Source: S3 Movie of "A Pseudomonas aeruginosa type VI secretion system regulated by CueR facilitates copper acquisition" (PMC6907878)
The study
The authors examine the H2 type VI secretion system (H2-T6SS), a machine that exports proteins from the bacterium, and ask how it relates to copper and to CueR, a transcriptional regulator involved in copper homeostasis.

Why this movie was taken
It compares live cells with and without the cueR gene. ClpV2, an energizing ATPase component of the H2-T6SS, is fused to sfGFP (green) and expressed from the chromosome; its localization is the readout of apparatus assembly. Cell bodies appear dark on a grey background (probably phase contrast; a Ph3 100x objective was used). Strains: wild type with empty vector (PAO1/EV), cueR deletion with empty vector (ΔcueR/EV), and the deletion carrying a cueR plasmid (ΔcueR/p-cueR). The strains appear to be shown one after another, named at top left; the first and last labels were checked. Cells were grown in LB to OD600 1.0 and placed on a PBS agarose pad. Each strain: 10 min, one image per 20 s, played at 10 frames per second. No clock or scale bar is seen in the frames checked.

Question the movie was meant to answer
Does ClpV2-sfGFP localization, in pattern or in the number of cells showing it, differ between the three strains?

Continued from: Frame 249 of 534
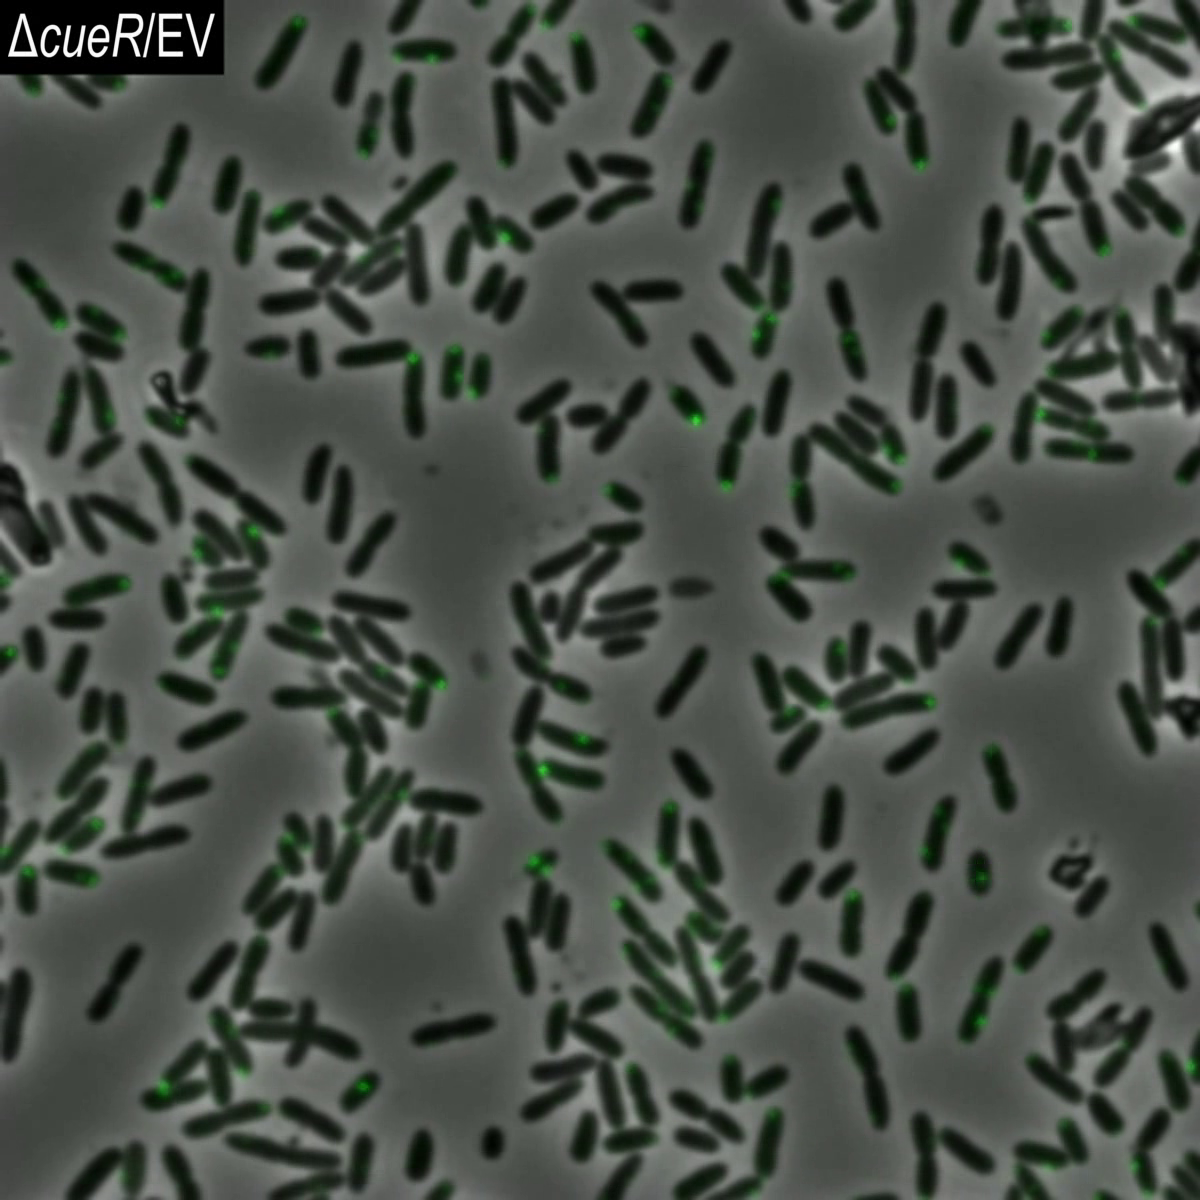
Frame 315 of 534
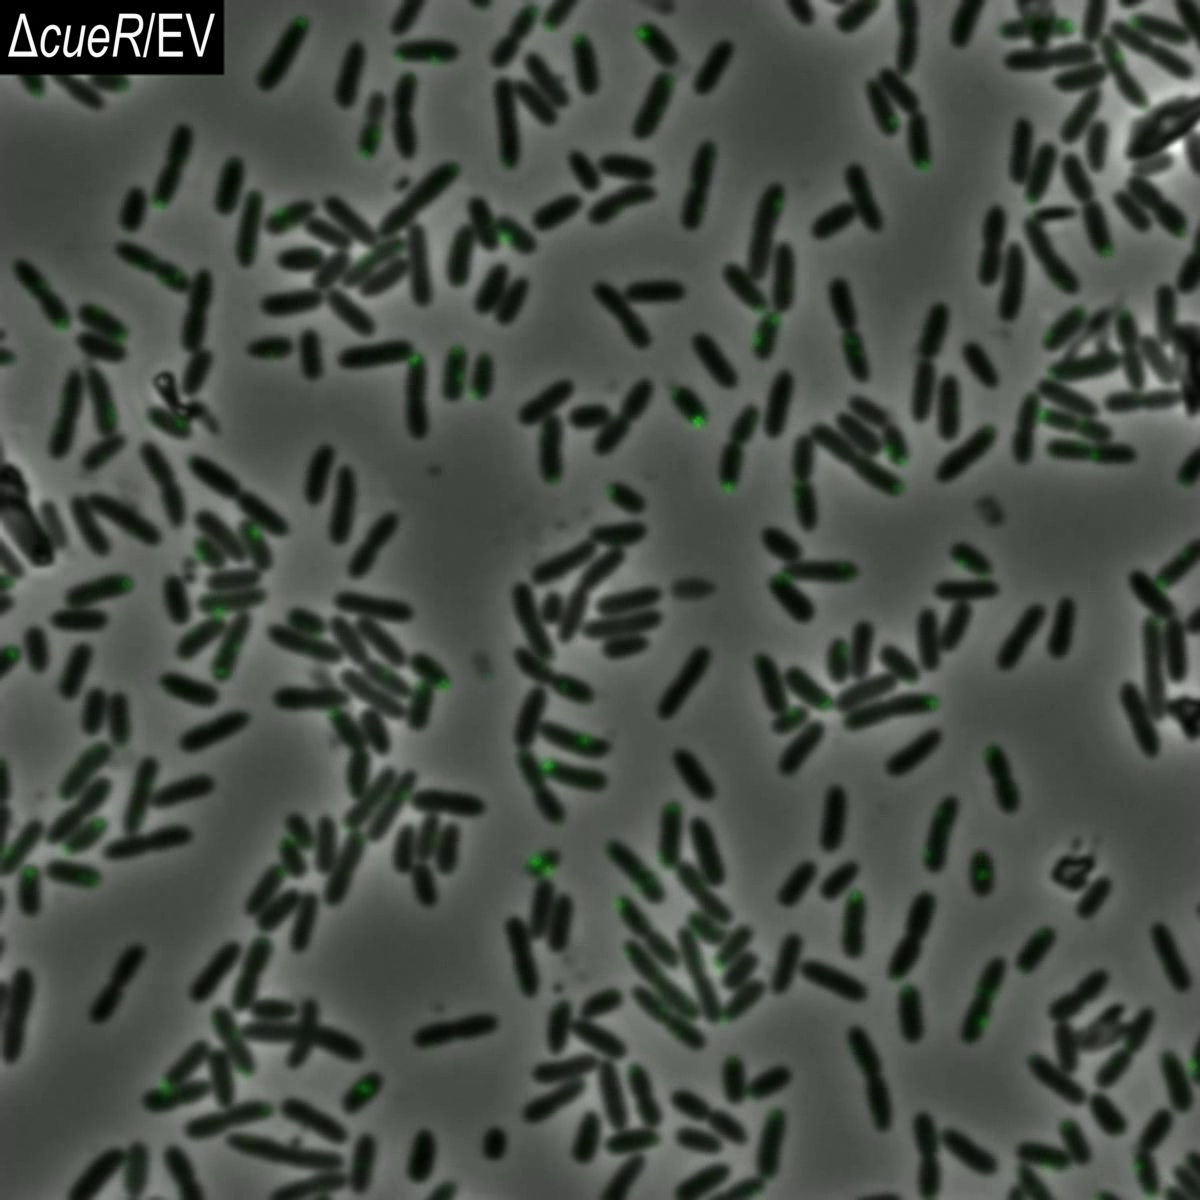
Most ΔcueR cells still hold ClpV2 at fixed sites, with no convincing new focus. The spot at one pole of the short isolated rod, the spot where several rods meet and the polar spots of other cells have now lasted more than seven minutes, so one contraction followed by prompt disassembly is an unlikely explanation for them. In bacteria generally, protein aggregates often collect at poles, where the nucleoid excludes them, but stable or repeatedly used machines could sit there too. In Burkholderia, one ClpV forms polar foci even without its T6SS gene cluster [PMC6394029], so a polar focus need not mark a sheath.

Two foci do move. The one in the other short rod keeps wandering between the poles and mid-cell, as a loose particle would. In a second rod a lateral focus slides slowly along one side while the focus at its pole stays put, so some lateral ClpV2 structures are not firmly fixed either.

ClpV2 signal keeps fading gradually in foci and cytoplasm, as bleaching would produce. It shows no recovery, so new ClpV2-sfGFP is probably not replacing the loss in these cells, which do not visibly grow or divide. The mutant's abundance of labelled cells therefore looks like a state inherited from LB culture, not one developing on the pad.

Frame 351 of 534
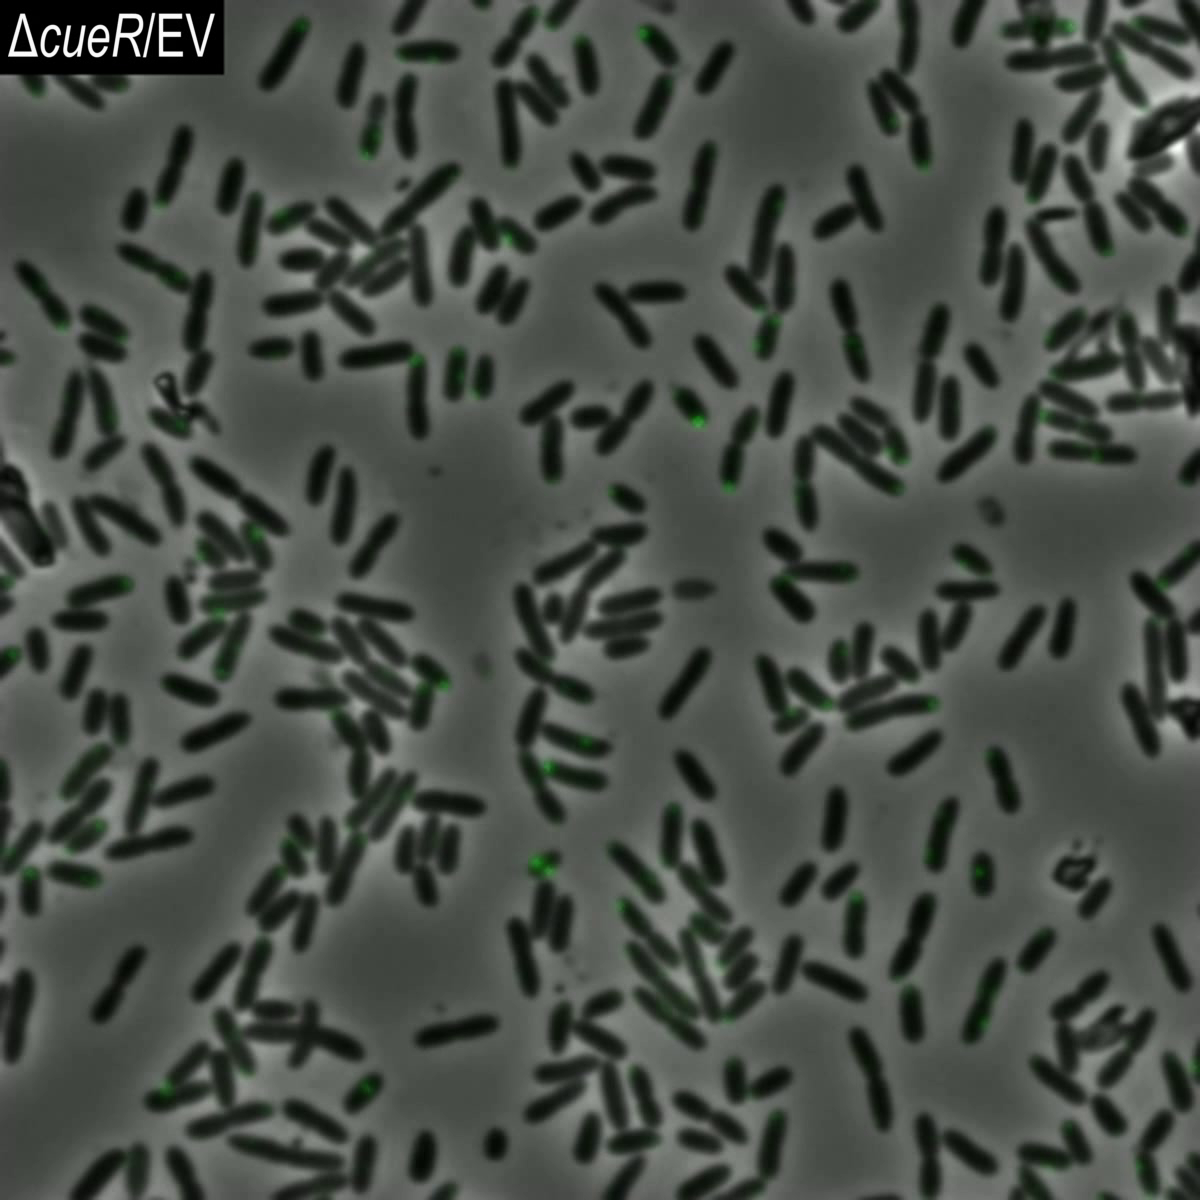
The ΔcueR population did not visibly change: most ClpV2 stays at the same polar and lateral sites, and no dark rod convincingly gains a focus. The mutant has now been followed for almost its full ten minutes. Fixed sites such as the pole of the short isolated rod have lasted throughout, and most others dim slowly, the typical focus keeping about a third of its first brightness. The focus in the other short rod still moves about its cell, and the sliding lateral focus has by now covered about a quarter of its rod's length, so these two are probably not anchored machines.

ΔcueR therefore differs from wild type mainly in how many cells hold ClpV2, localized and diffuse, not in any visible cycling of it. CueR loss probably raises the amount of H2 machinery made before imaging, and non-growing cells then keep it. Some fixed foci could still be working machines that fire repeatedly in place, since images 20 s apart could miss brief gaps; a sheath marker or a secretion assay would be needed to show firing. The complemented strain must now show whether restoring cueR lowers the number of labelled cells.

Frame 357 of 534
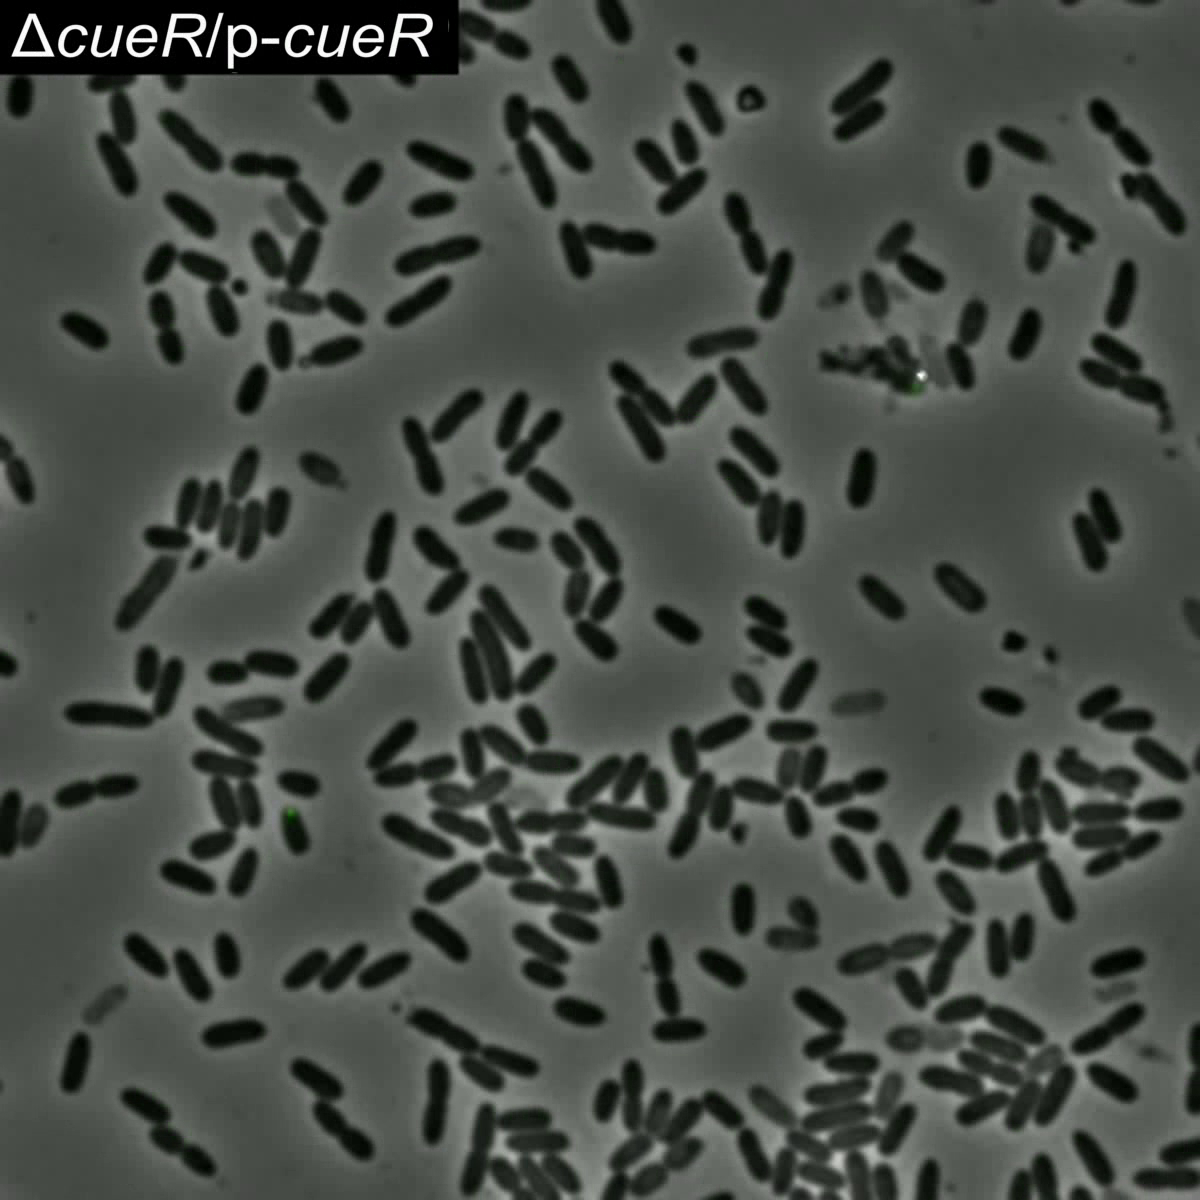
The cells are now ΔcueR carrying plasmid-borne cueR, and restoring the regulator returns ClpV2 to a sparse state like wild type. Among about 300 rods, only one clearly holds a bright polar ClpV2-sfGFP focus; another bright spot lies in a clump of debris and may not come from a living cell. The diffuse glow of the mutant cells is gone too. Because this sequence has just begun, bleaching during it cannot explain the low signal. The rescue ties the mutant's excess ClpV2 to cueR loss, though it still cannot show whether CueR represses H2 genes directly or acts through copper handling.

This population also contains pale, ghost-like rods, about one cell in twenty, that have probably lysed, and a few cells with small blebs. Its rods are slightly plumper than those of either other strain and somewhat shorter than wild type, though no shorter than the mutant. Extra CueR might stress them, or this culture may simply differ. Poor health could lower ClpV2 independently, but most rods are phase-dark and look intact, yet still lack foci.

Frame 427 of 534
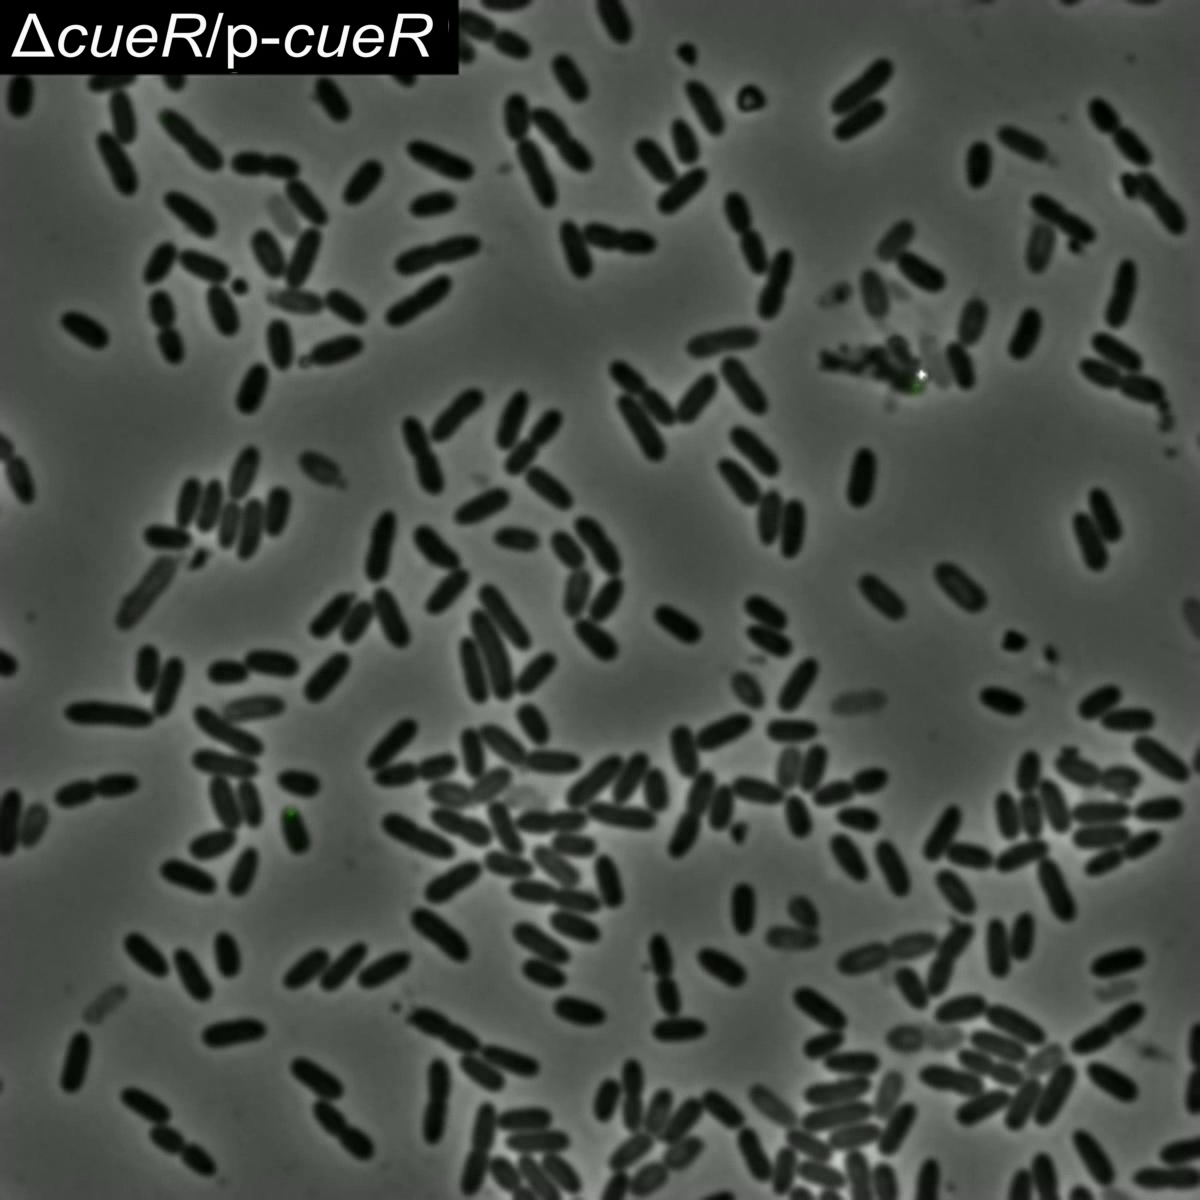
The complemented cells keep the H2-T6SS sparse. No rod convincingly gains a ClpV2-sfGFP focus, and the one clear focus stays at the same pole of its short rod, dimming slightly. If the strains share the movie equally, this covers about four minutes, so the low count is not just a momentary lull. That polar spot persists like those in ΔcueR, so plasmid-borne cueR mainly lowers how many cells hold localized ClpV2, with no visible effect on how long a focus lasts. A stalled sheath, repeated firing in place or an aggregate remain possible.

One long rod beside a cluster seems to turn paler while keeping its outline. It is probably losing dense cytoplasm through a leaking envelope, which would suggest some cells in this culture are still failing on the pad. It carries no visible ClpV2 focus, and neither do its neighbours, so nothing ties its decline to H2 firing. Most rods stay phase-dark and do not visibly grow, divide or move.

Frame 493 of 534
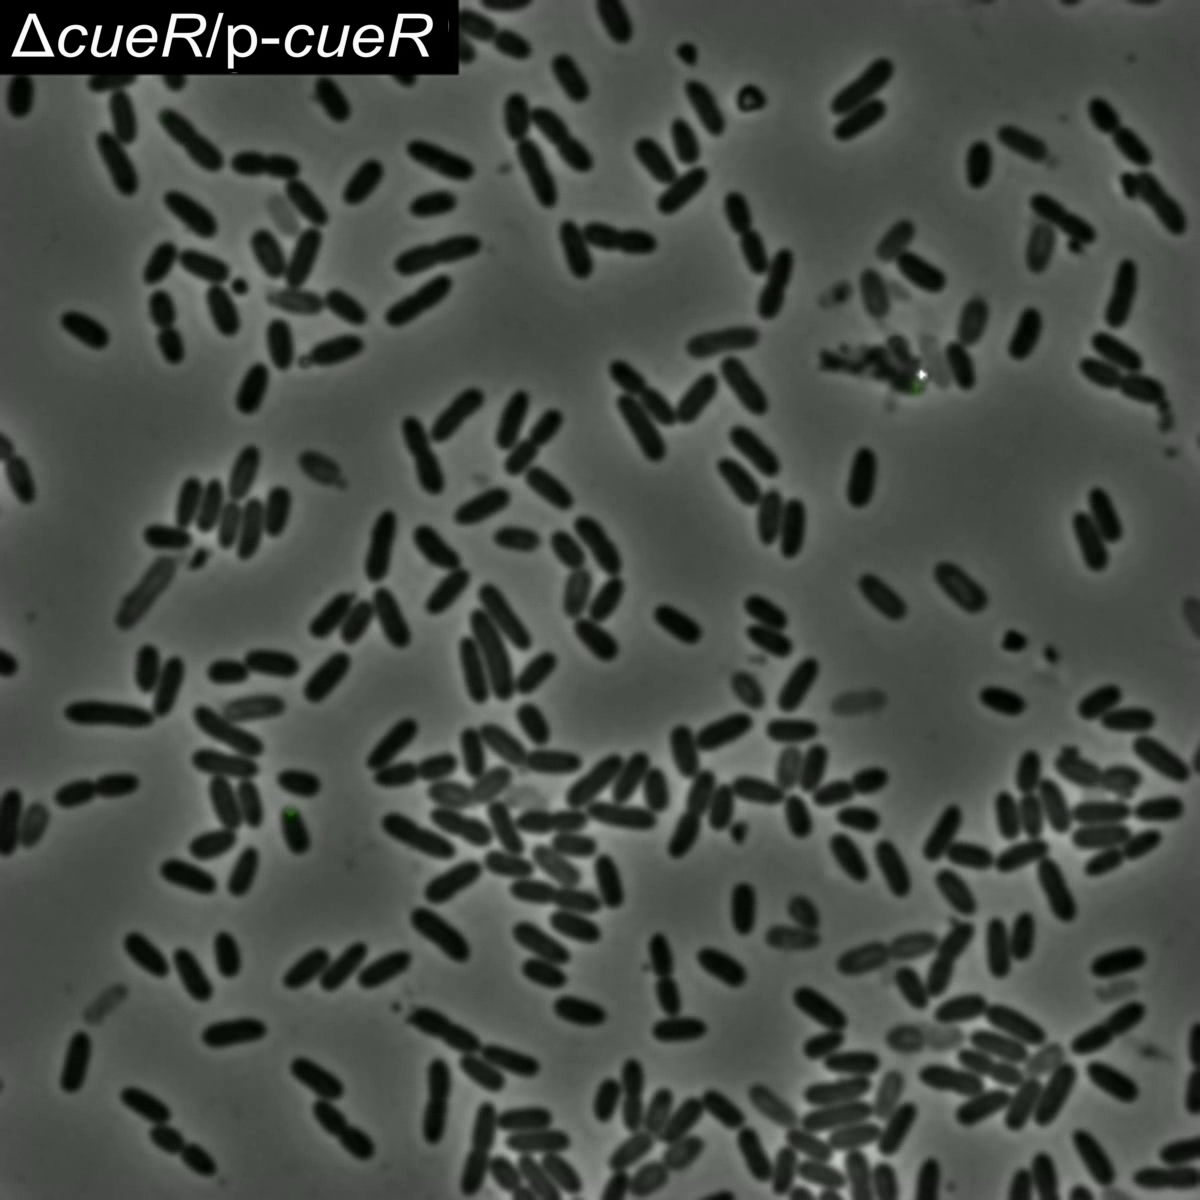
The complemented cells did not visibly change: no dark rod gains a convincing ClpV2-sfGFP focus, and the single clear focus stays at the same pole of its short rod, only slightly dimmer. If the strains share the movie equally, that site has now lasted more than seven minutes, much like the persistent sites in ΔcueR. Restoring cueR therefore still appears to lower how many cells hold localized ClpV2, without setting up visible assembly and disassembly cycles in the few that do. With only one clear focus, any comparison of focus lifetimes is weak.

The long rod that seemed to be paling keeps about the same density now, and I see no clear new lysis among its neighbours. Cell damage is therefore not spreading visibly, and most of it probably predates this interval. The intact, phase-dark rods still lack foci, so ongoing death is an unlikely reason for the low ClpV2 signal.

